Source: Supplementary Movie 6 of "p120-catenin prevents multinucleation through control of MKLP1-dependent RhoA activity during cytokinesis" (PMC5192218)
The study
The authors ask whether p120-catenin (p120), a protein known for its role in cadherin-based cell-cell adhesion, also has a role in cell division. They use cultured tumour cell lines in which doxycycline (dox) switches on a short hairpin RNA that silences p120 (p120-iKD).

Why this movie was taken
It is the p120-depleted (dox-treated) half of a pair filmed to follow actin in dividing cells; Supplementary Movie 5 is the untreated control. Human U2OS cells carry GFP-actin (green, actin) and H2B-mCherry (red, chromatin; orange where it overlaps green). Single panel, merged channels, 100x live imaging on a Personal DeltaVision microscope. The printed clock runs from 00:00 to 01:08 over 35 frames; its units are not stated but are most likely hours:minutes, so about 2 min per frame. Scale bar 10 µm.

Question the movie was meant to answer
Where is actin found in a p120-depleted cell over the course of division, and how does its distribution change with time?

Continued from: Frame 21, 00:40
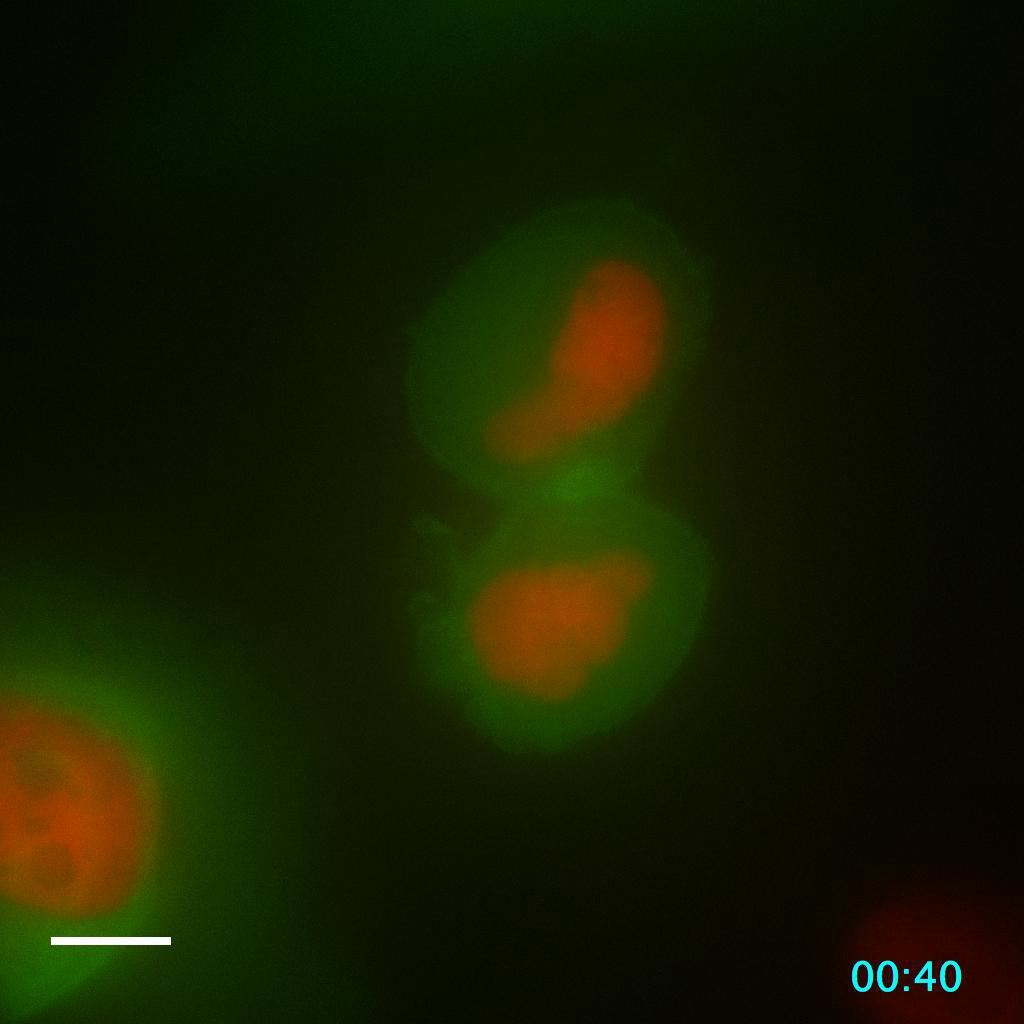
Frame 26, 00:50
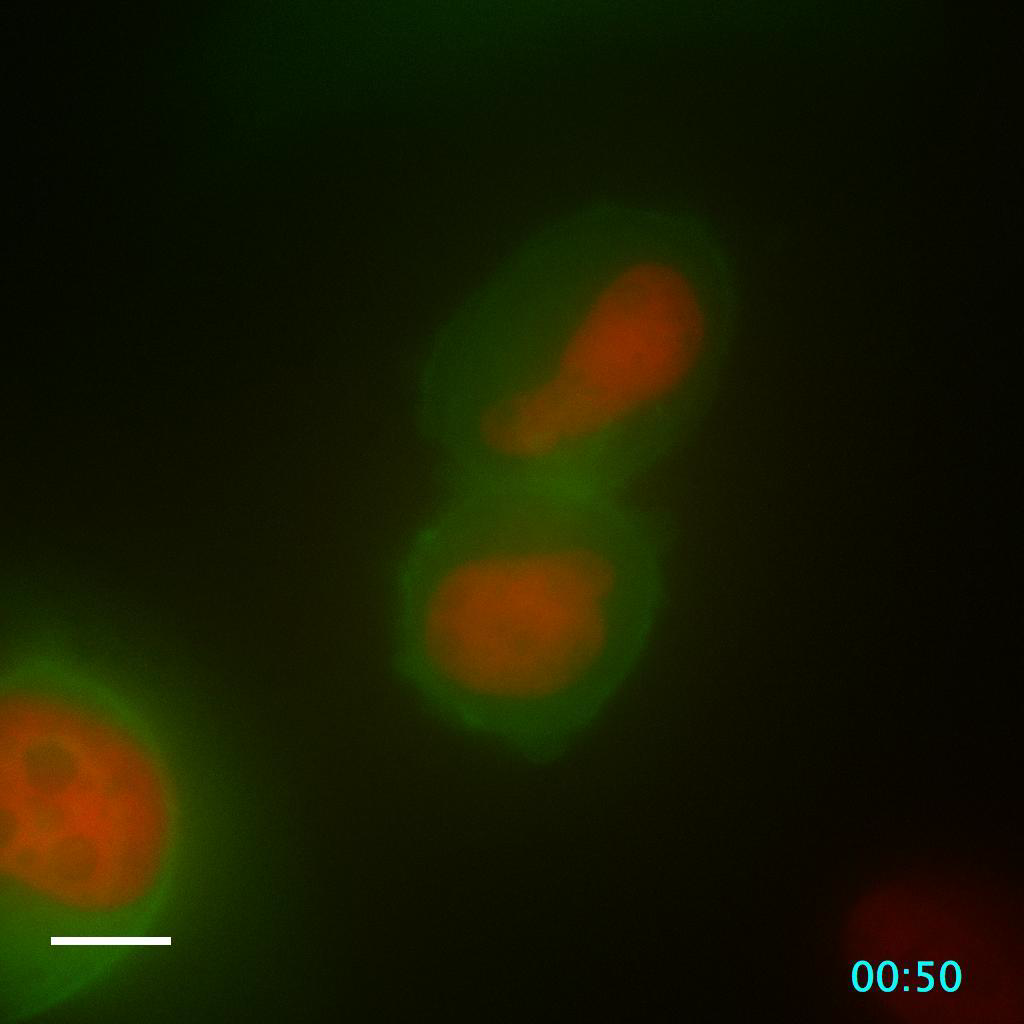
Cleavage stays stalled, while the two nuclei go on re-forming. The neck is at most 1–2 µm wider at 00:50 than at 00:40, within the uncertainty set by its blurred edges, so reversal is not yet established. Its GFP-actin looks fainter, but the cytoplasm has dimmed alongside it; the patch is still about 1.6 times as bright as the surrounding cytoplasm and has only spread slightly. The fading is therefore mostly bleaching and general dimming, and does not show that the contractile zone is losing filaments. The lobe with the blebbing flank has also shifted sideways, changing how the lobes overlap.

Cortical weakness now lies beside the neck. A rounded bleb is present there at 00:42, gone by 00:44, back by 00:46 with GFP-actin at its base, and retracted by 00:50. Such local blebs may release pressure without the whole-lobe swings seen earlier.

One H2B-mCherry mass has become a smooth oval, while the other keeps a tail toward the neck. No chromatin visibly crosses the neck, so a chromosome bridge is not an evident cause of the stall.

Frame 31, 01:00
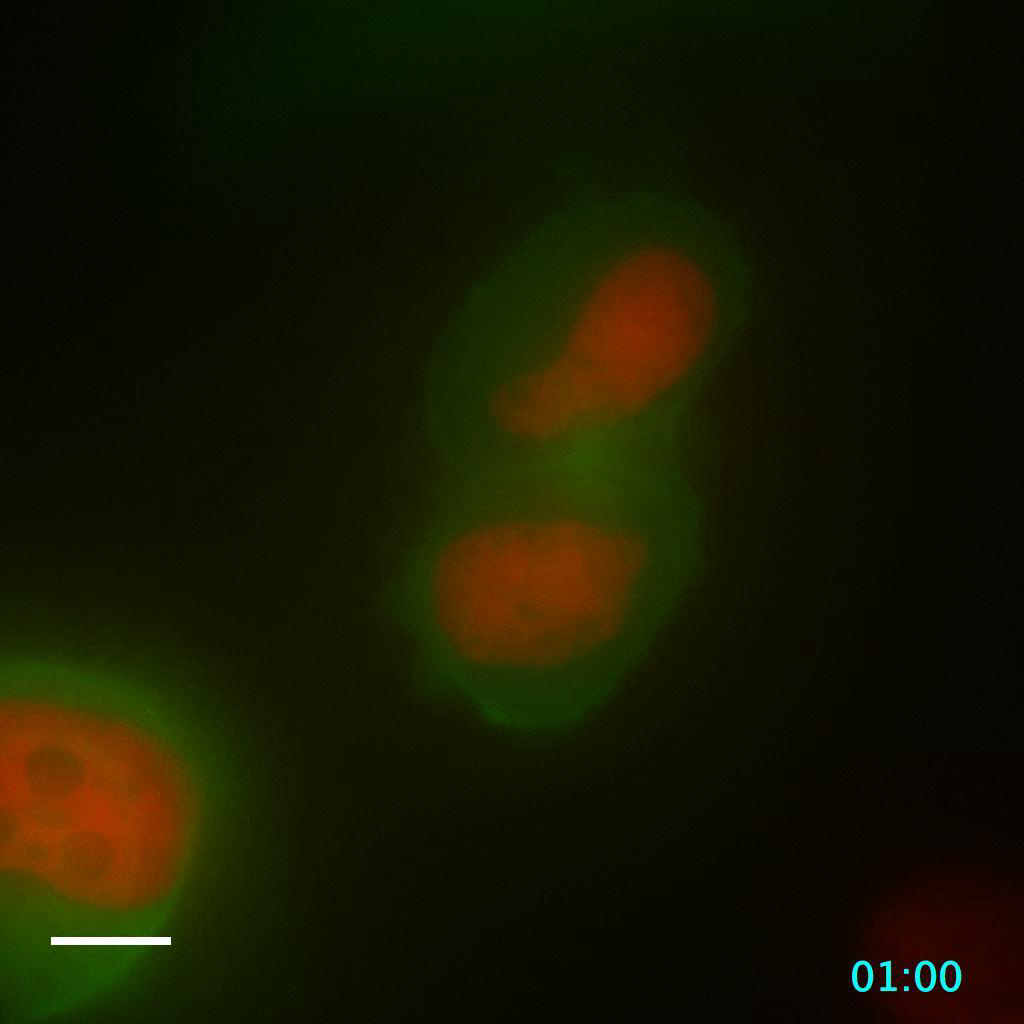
The notches between the lobes are opening, so the outline is becoming that of one elongated body, but this does not yet show that two cells are merging. The neck changes little until about 00:50, then widens to nearly 20 µm by 01:00: the indentation on one side has almost flattened, while the other remains only a shallow notch. The nuclear centres have come about 2 µm closer. A relaxing, regressing furrow would do this. So would daughters re-spreading and pressing together: in the untreated control, the outer cleft also opens after 00:20, while a bright midbody-like actin spot and, for a time, a line between the daughters remain.

GFP-actin still forms a patch between the nuclei, off-centre toward the remaining notch. It looks faint at 01:00 because the whole cell has dimmed, and the neighbour has lost signal too; against nearby cytoplasm the patch is as strong as at 00:50, at 1.6–1.8 times. Thus the actin zone has not visibly disassembled. It has not shrunk to a small spot as in the control either, so midbody formation is not evident. Small blebs still come and go beside the neck.

Mitotic exit is unaffected: the oval nucleus now shows faint gaps in H2B-mCherry, possibly re-forming nucleoli, and the other keeps its club shape.

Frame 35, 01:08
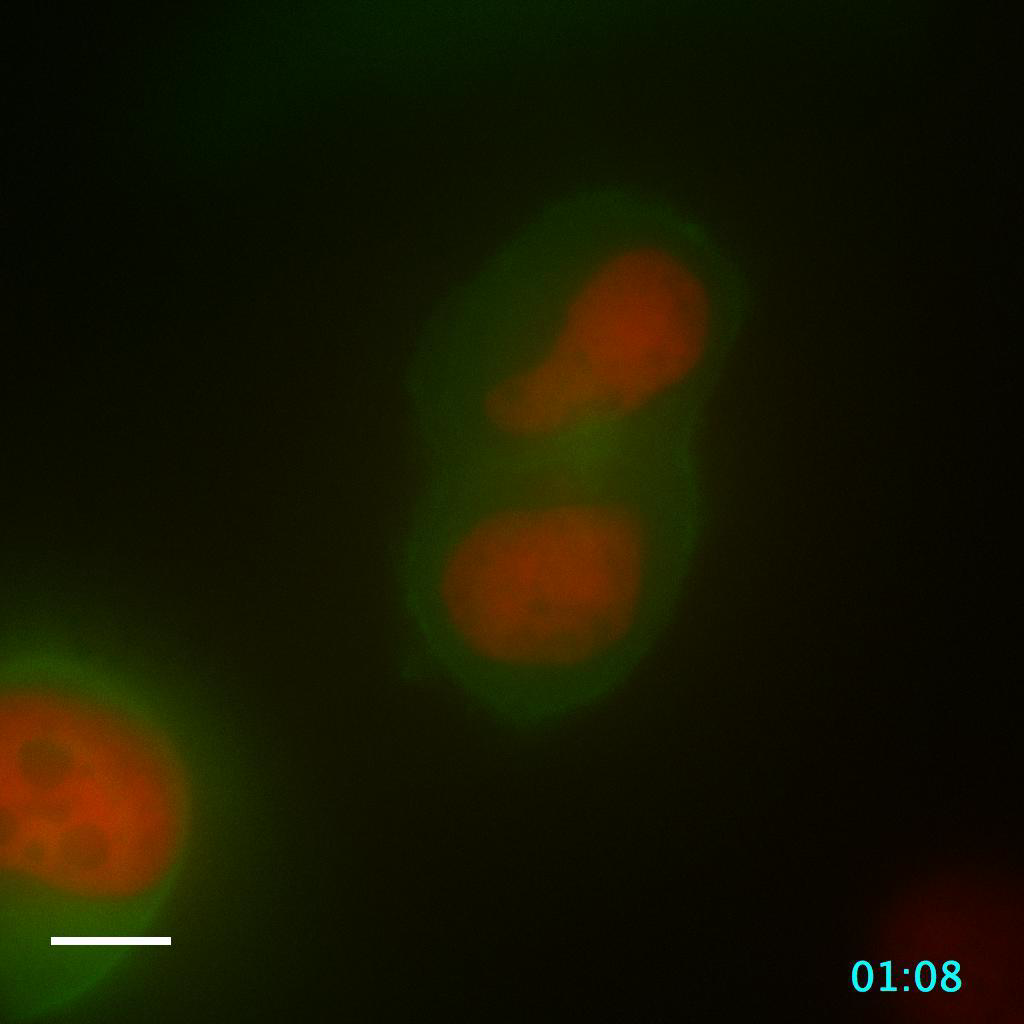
The outer cleft keeps opening, leaving two re-formed nuclei inside one smooth outline, but whether the cell has become binucleate stays unresolved. The neck widens from about 20 to 22–23 µm, nearly as wide as the lobes, and only shallow dents mark the former cleavage plane. The nuclei come about 1 µm closer. GFP-actin persists off-centre between them to the last frame, still about 1.6 times the surrounding cytoplasm although the whole image has dimmed. A faint, thin actin line also runs from this patch across toward a dent, best seen from 01:00. It could be cortex along a boundary between daughters, a collapsing furrow fold, or the edge of one lobe overlapping the other. Flank blebs have largely subsided, and both nuclei show faint gaps in H2B-mCherry, possibly nucleoli.

Actin thus moved from alternating polar patches to a late, broad equatorial zone that persisted but closed poorly. In other cells p120 restrains RhoA, whose activity rises when p120 is lost (PMC4065672), so contractility here may be poorly confined, though this movie shows no RhoA activity. Regression remains plausible: in the companion RhoA movie of a p120-depleted cell, a line between the lobes forms and later vanishes. The control cell's prompt furrow shows what is abnormal here; more cells are needed to attribute it to p120 loss.

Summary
This U2OS cell segregates its chromosomes and re-forms nuclei, but its actin cortex is too unstable to cleave it promptly. At 00:00 a round cortex with a thin, even GFP-actin rim encloses a probable metaphase plate. Anaphase begins by about 00:04, when one pole already blebs; the opposite end follows by 00:06. From 00:08 to 00:14 the two ends contract alternately, with dense actin patches switching ends, and cytoplasm and spindle are pushed back and forth. Probably actomyosin contracts at one pole while pressure expands the weaker one.

An actin-associated notch appears at 00:14, and by 00:18 the cell is indented on both sides. The swings fade around 00:22–00:30, when the furrow settles between the chromosome sets. It narrows only to about 11–12 µm by 00:40 and changes little to 00:50; the outline then opens to nearly 20 µm at 01:00 and 22–23 at 01:08. Chromatin meanwhile rounds up and decondenses. The final outline holds two nuclei, but a binucleate cell and two closely pressed daughters cannot be told apart here.

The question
In this cell, actin begins as an even cortical rim (00:00), then concentrates in bleb rims and alternating polar patches (00:04–00:14; clearest at 00:12). Equatorial enrichment comes late: one-sided at 00:14, diffuse at 00:20, a compact neck patch from 00:26. It persists to 01:08 at about 1.5–1.8 times the nearby cytoplasm; its apparent fading follows dimming of the whole cell. A flank patch also recurs around 00:24–00:34. The untreated control contrasts: smooth poles, a deep furrow by 00:06, an equatorial actin band from 00:08, and a small bright actin spot by about 00:22.

The movie largely answers where actin goes, but not how division ends. Widefield blur, tilt and overlapping lobes obscure whether a true ring formed or closed, and diffuse GFP-actin includes unpolymerised protein. One cell of each kind cannot show that p120 loss caused the pattern, although a second p120-depleted cell, filmed by DIC, also blebs and swells unevenly after anaphase onset.

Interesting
First, the polar swings (roughly 4-minute cycle, at the limit of 2-minute sampling) fade as the furrow becomes established. The neck may block cytoplasmic flow, or cortical contractility may simply decline. The timing is clear; the cause is uncertain. Imaging myosin II and a RhoA activity sensor every 10 seconds, with local laser ablation of one pole's cortex, could separate these.

Second, the furrow stalls with actin still in place, then the outer cleft opens without a visible loss of that actin. A regressing furrow and re-spreading daughters both fit: the control's cleft opens too, while a line between the lobes later vanishes in the companion RhoA movie of a p120-depleted cell. A membrane marker in 3D, with photoactivation of a cytoplasmic dye in one lobe, would show whether the lobes are continuous. If they are, weak anchorage is a candidate: human cells with anillin mutants poorly recruited to the membrane form oscillating, transient furrows and become binucleate (PMC5230765).

Third, one nucleus re-forms as a club and keeps that shape to 01:08. Its chromosome set already had a hooked end beside the neck at 00:14–00:16, after being squeezed into a wedge at 00:12, so cortical forces may have deformed it before the envelope formed. This is a moderate-confidence guess; lamin imaging and mild myosin inhibition, timed after anaphase onset, could test it.

